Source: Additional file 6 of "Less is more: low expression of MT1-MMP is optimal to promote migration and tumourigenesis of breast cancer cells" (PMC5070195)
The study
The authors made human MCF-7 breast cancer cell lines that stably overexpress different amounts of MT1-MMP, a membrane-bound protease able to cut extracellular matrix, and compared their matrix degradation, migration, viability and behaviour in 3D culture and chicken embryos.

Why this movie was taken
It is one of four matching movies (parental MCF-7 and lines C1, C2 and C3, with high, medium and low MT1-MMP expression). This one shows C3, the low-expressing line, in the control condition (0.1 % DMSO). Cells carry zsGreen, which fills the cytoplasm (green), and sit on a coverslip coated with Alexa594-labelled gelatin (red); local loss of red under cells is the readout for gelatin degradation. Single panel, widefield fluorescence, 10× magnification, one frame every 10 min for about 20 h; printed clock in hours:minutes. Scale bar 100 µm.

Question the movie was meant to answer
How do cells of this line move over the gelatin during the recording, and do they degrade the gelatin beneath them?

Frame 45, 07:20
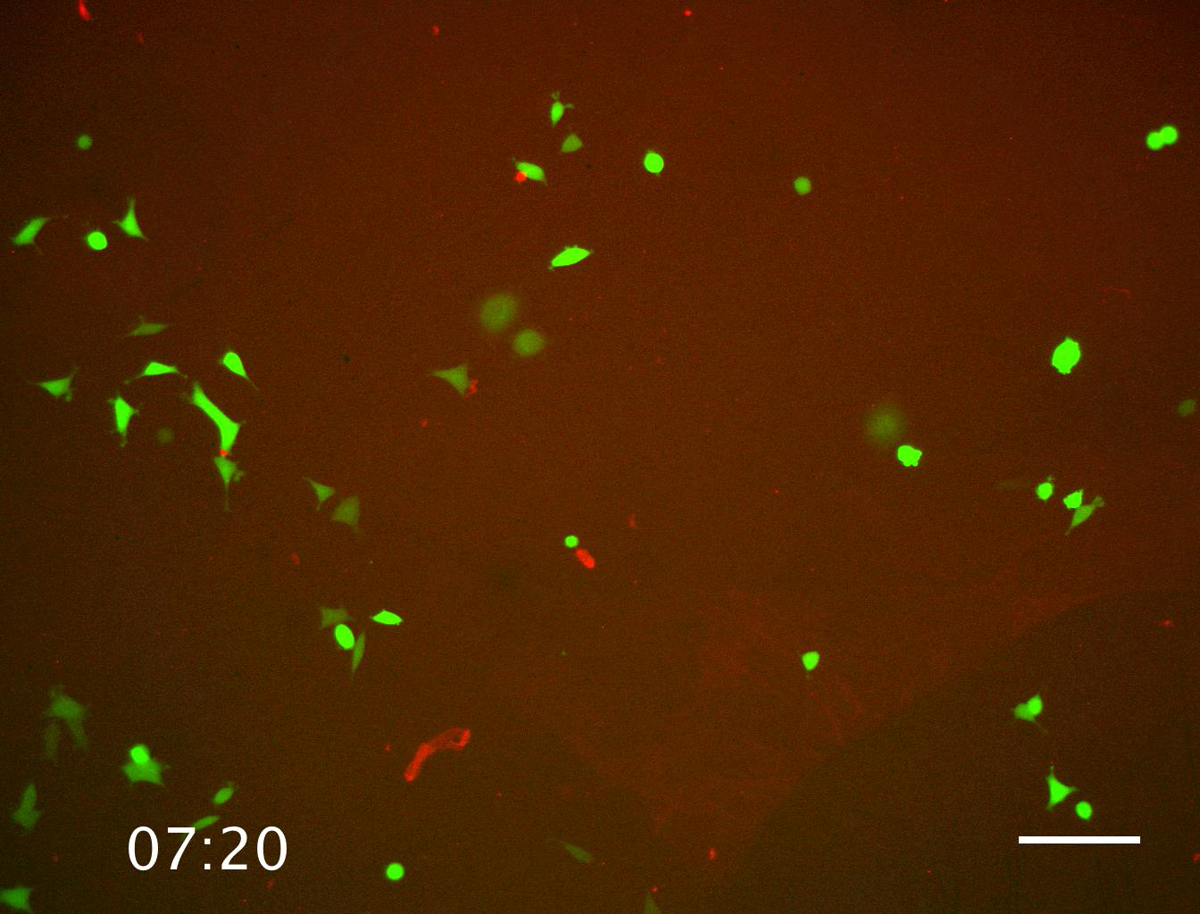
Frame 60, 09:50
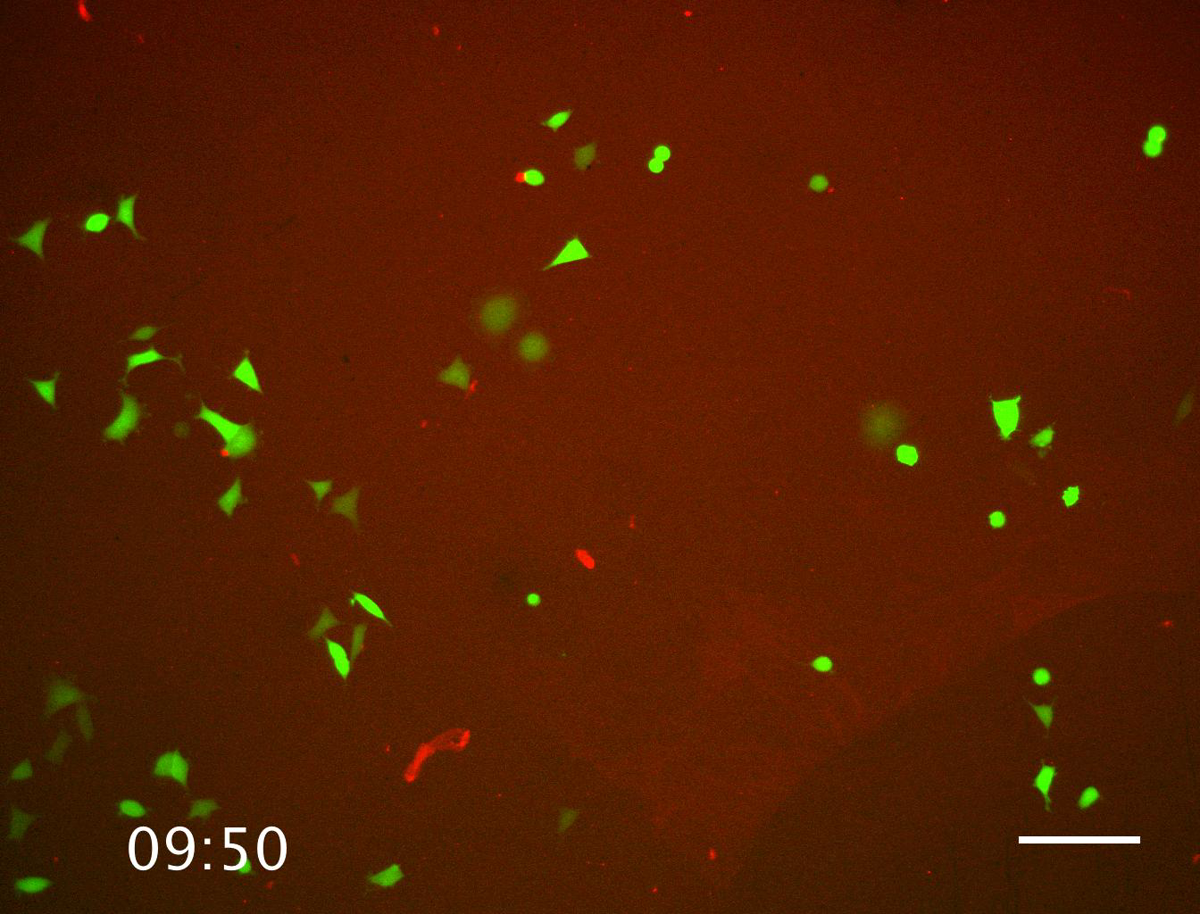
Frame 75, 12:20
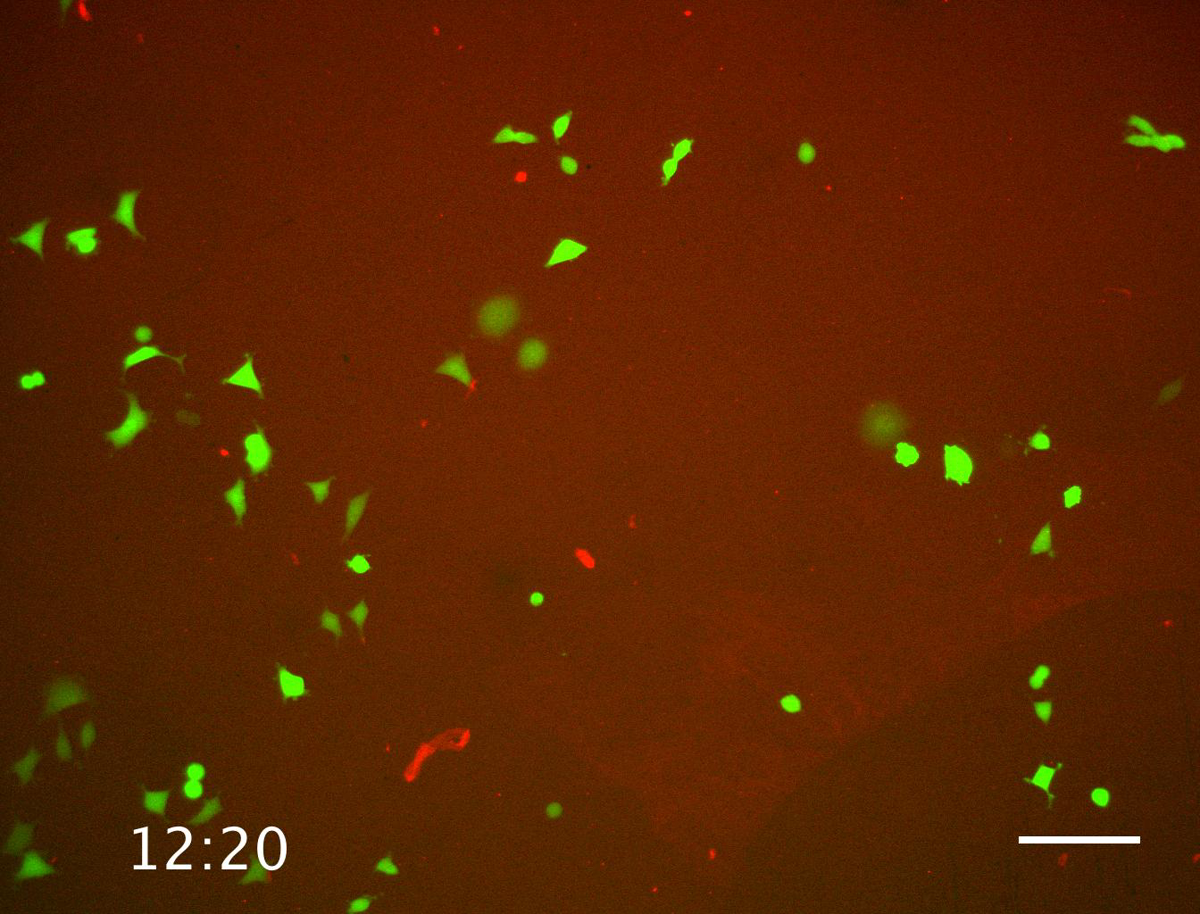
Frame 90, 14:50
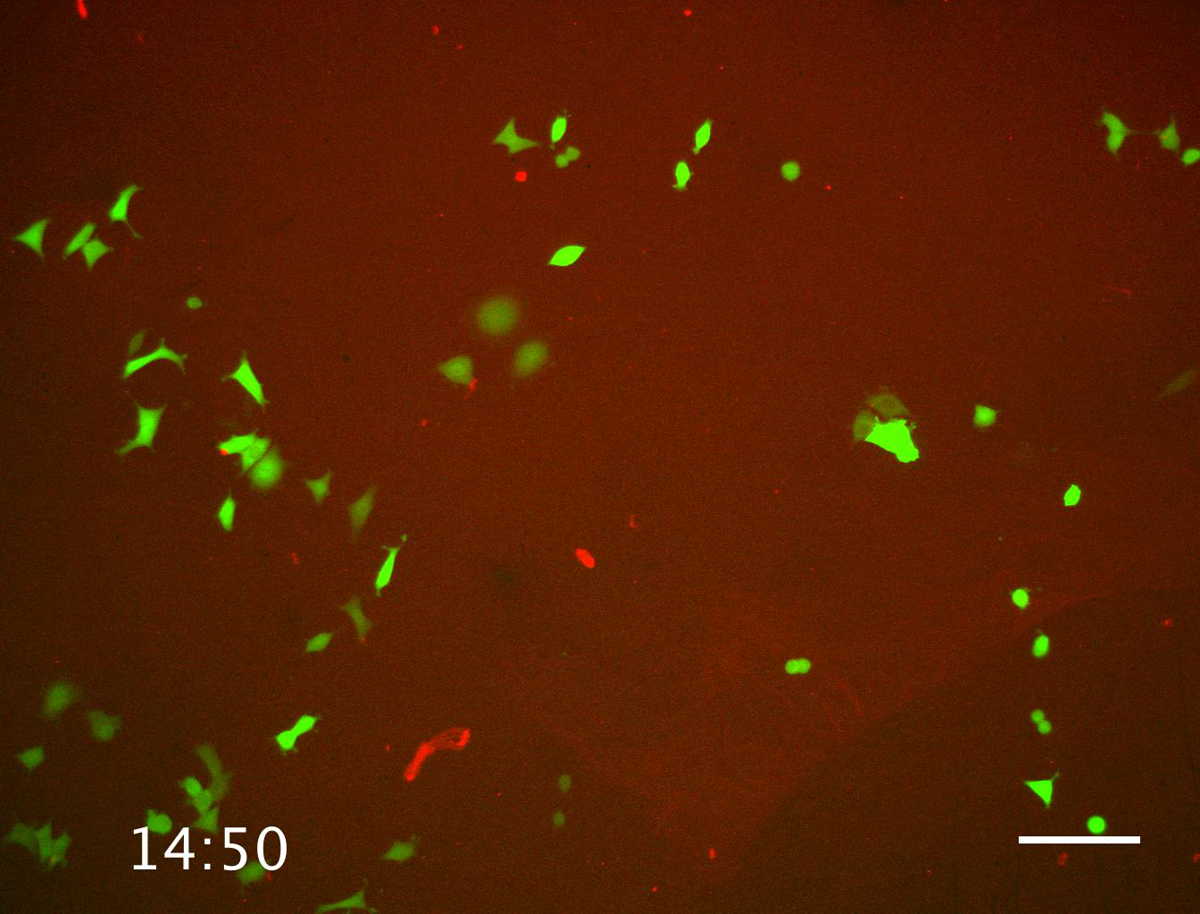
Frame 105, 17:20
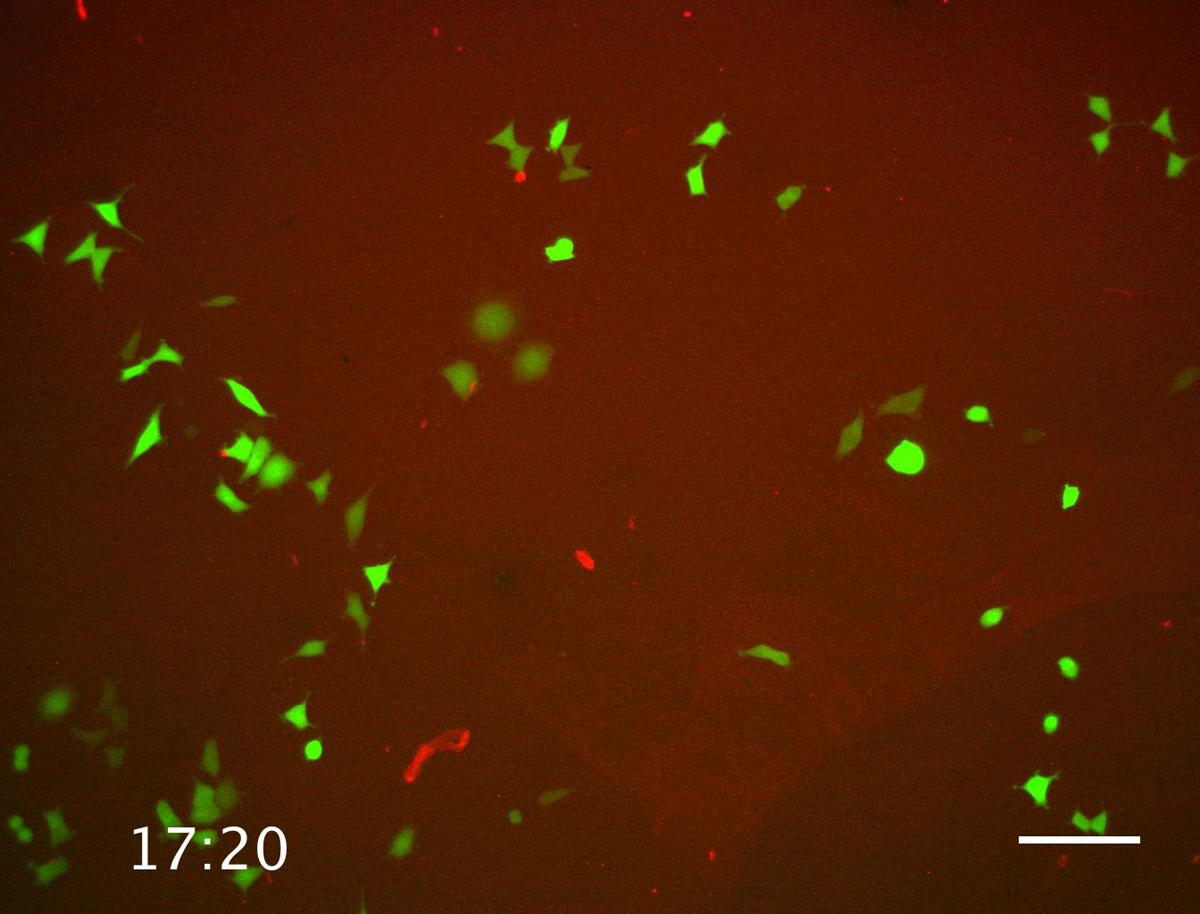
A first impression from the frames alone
Daughters share one outline and crawl as a unit for about 5 h before separating without a new rounding. Frames: the sphere becomes a doublet at about 08:50 and re-spreads. From about 10:10 to 14:50 it is one elongated or bilobed outline that shifts roughly 65 µm (my estimate from the close-ups). Two bodies are distinct at 15:10 and clearly apart by 15:50. I see no sphere before this second separation, so a fresh mitosis is not obvious. Established: cytokinesis ends with abscission of a midbody bridge, and daughter re-adhesion and traction help to complete it. Inference: abscission was delayed, or sibling adhesion held for about 6 h. Together with the right-hand-column pair (14:30 to 19:00), this makes late separation a plausible outcome for the other doublets that returned to one outline.

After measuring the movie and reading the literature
Newborn sister cells stay joined for hours
After one breast cancer cell divided, its two daughters stayed together and crawled as one patch for about six and a half hours before parting, and eight other sister pairs that could be followed to parting also took about four hours or more.

What cannot be tested comes first: nothing in this movie shows whether the two daughters shared cytoplasm. Green is clipped, and there is no membrane, nuclear or midbody label. Delayed abscission is therefore permitted, not shown.

The event itself is real. A round cell cleaves in frame 54 (08:50), the daughters close up, and by frame 61 they have respread as one bright patch. It stays one outline in 39 of 39 frames to 92, moves about 67 um with negligible drift, and is two cells in frame 93, 6.5 h after cleavage. No second mitosis intervenes: the mother's circularity was 0.95-0.97, and the patch never exceeds 0.82. Fluorescence before and after the split agrees, 135k against 67k plus 68k, as expected for two similar sisters, though clipping makes this approximate.

Shape alone does not prove two bodies. The patch is waisted in 44 % of frames and the separated daughters in 0-4 %, but an undivided neighbour is waisted in 28 %, and the target has no waist for about an hour.

Other pairs are more informative. I viewed 27 division candidates in four movies; 9 could be followed to clear parting, five in this movie, three in parental MCF-7 and one in C1. They parted at about 4.2 to 11.8 h, with the target second longest. A well-exposed parental pair forms a single bow-tie, then an hourglass, then two cells, as the target does. The behaviour is not peculiar to low MT1-MMP; C2 was not testable. The count does not give a typical time: 18 candidates were lost, crowded, short or still joined. One C3 pair shows two bodies on a thin link after about 1 h before closing again, and one C1 pair never parted in 7 h, which could be true cytokinesis failure.

I read the target as ordinary sister coherence, held by adhesion, a residual bridge or both, and ended by the daughters crawling apart. That mechanism is inferred. Furrow regression followed by tearing is unlikely but not excluded.

The paper does not mention it; Fig. 6 gives distance classes and gelatin loss. The nearest known result is late, traction-aided parting of re-plated fibroblasts; a review covers how daughter movement affects abscission, and sisters staying neighbours is usual in intestinal organoids. What is left as new is a small description in sparse MCF-7-derived cells. A midbody marker, a nuclear label and photoactivation of one lobe would settle the remaining question.

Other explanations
1. Abscission itself delayed about 6 h with cytoplasm shared: about 20 %, a subset of the favoured account. For: stretching and a thin link in frames 93-94. Against: touching sisters give the same picture. Untested.
2. Furrow regression to a binucleate cell, then traction fission: about 8 %. For: no neck in frames 71-77; C1 pair 77 looks like a regression. Against: similar halves; in PMC5823655 cytochalasin-made binucleate cells did not part by traction.
3. Fresh mitosis before frame 93: under 2 %.
4. An unrelated cell joined and later left: under 3 %; the two dim neighbours remain visible and separate from it.
5. Display clipping: exaggerates the single outline, but less clipped pairs behave alike, so it is not the cause.
6. Effect of low MT1-MMP: not supported; parental and C1 pairs do it. Numbers are too small to compare lines.

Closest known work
Nearest: PMC5823655 (opened by passages): human BJ fibroblasts held in suspension and re-plated on fibronectin part late, about 60 % within 9 h versus 2-3 h in normal adherent cells, by migration breaking the remaining bridge. Same: sisters part hours later by pulling, without new mitosis. Different: fibroblasts, prior suspension, bridge stained.
PMC9730121 (opened by passages): review; in HeLa, faster daughter migration and higher bridge tension go with later abscission; traction rupture discussed.
PMC5702049 (opened by passages): in intestinal organoids 70 % of sisters stay neighbours.
PMC6721694 (opened by passages): heated MCF-7 and MGC-803 cells, cytokinesis failure and fusion; bears on rival 2.
Left as new: only the description of nine sister pairs of sparse MCF-7-derived cells on gelatin parting after about 4-12 h. Searches 19-21, 29-32 and 35 found no such measurement; this is limited to those searches.

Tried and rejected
Internal border in green, red and blue: green clipped, others show compression edges only. Neck measure: not diagnostic, as an undivided cell scores 28 %. Automatic division finder missed the target and gives no rates.
The 18 of 27 candidates not counted: still joined or touching at the end after 5 h or more - C1 34 (rounded and immobile), C1 77 (one large outline), main 85 (touching), parental 90; too little follow-up - main 100, 105, 114, C1 111, 115; crowded or merging - main 65, 82, parental 18, C1 64, C2 87; lost or at edge - main 76, C1 36, C2 84; unresolved - main 73, in the right-hand column, so I could not confirm the first reader's companion pair.
Against a general rule: main 65 shows two bodies on a very thin link only about 1 h after cleavage, then a single outline again; main 82 may part within about 2 h but is crowded. Requiring followed, clear parting may favour late separators, so no typical time is claimed.

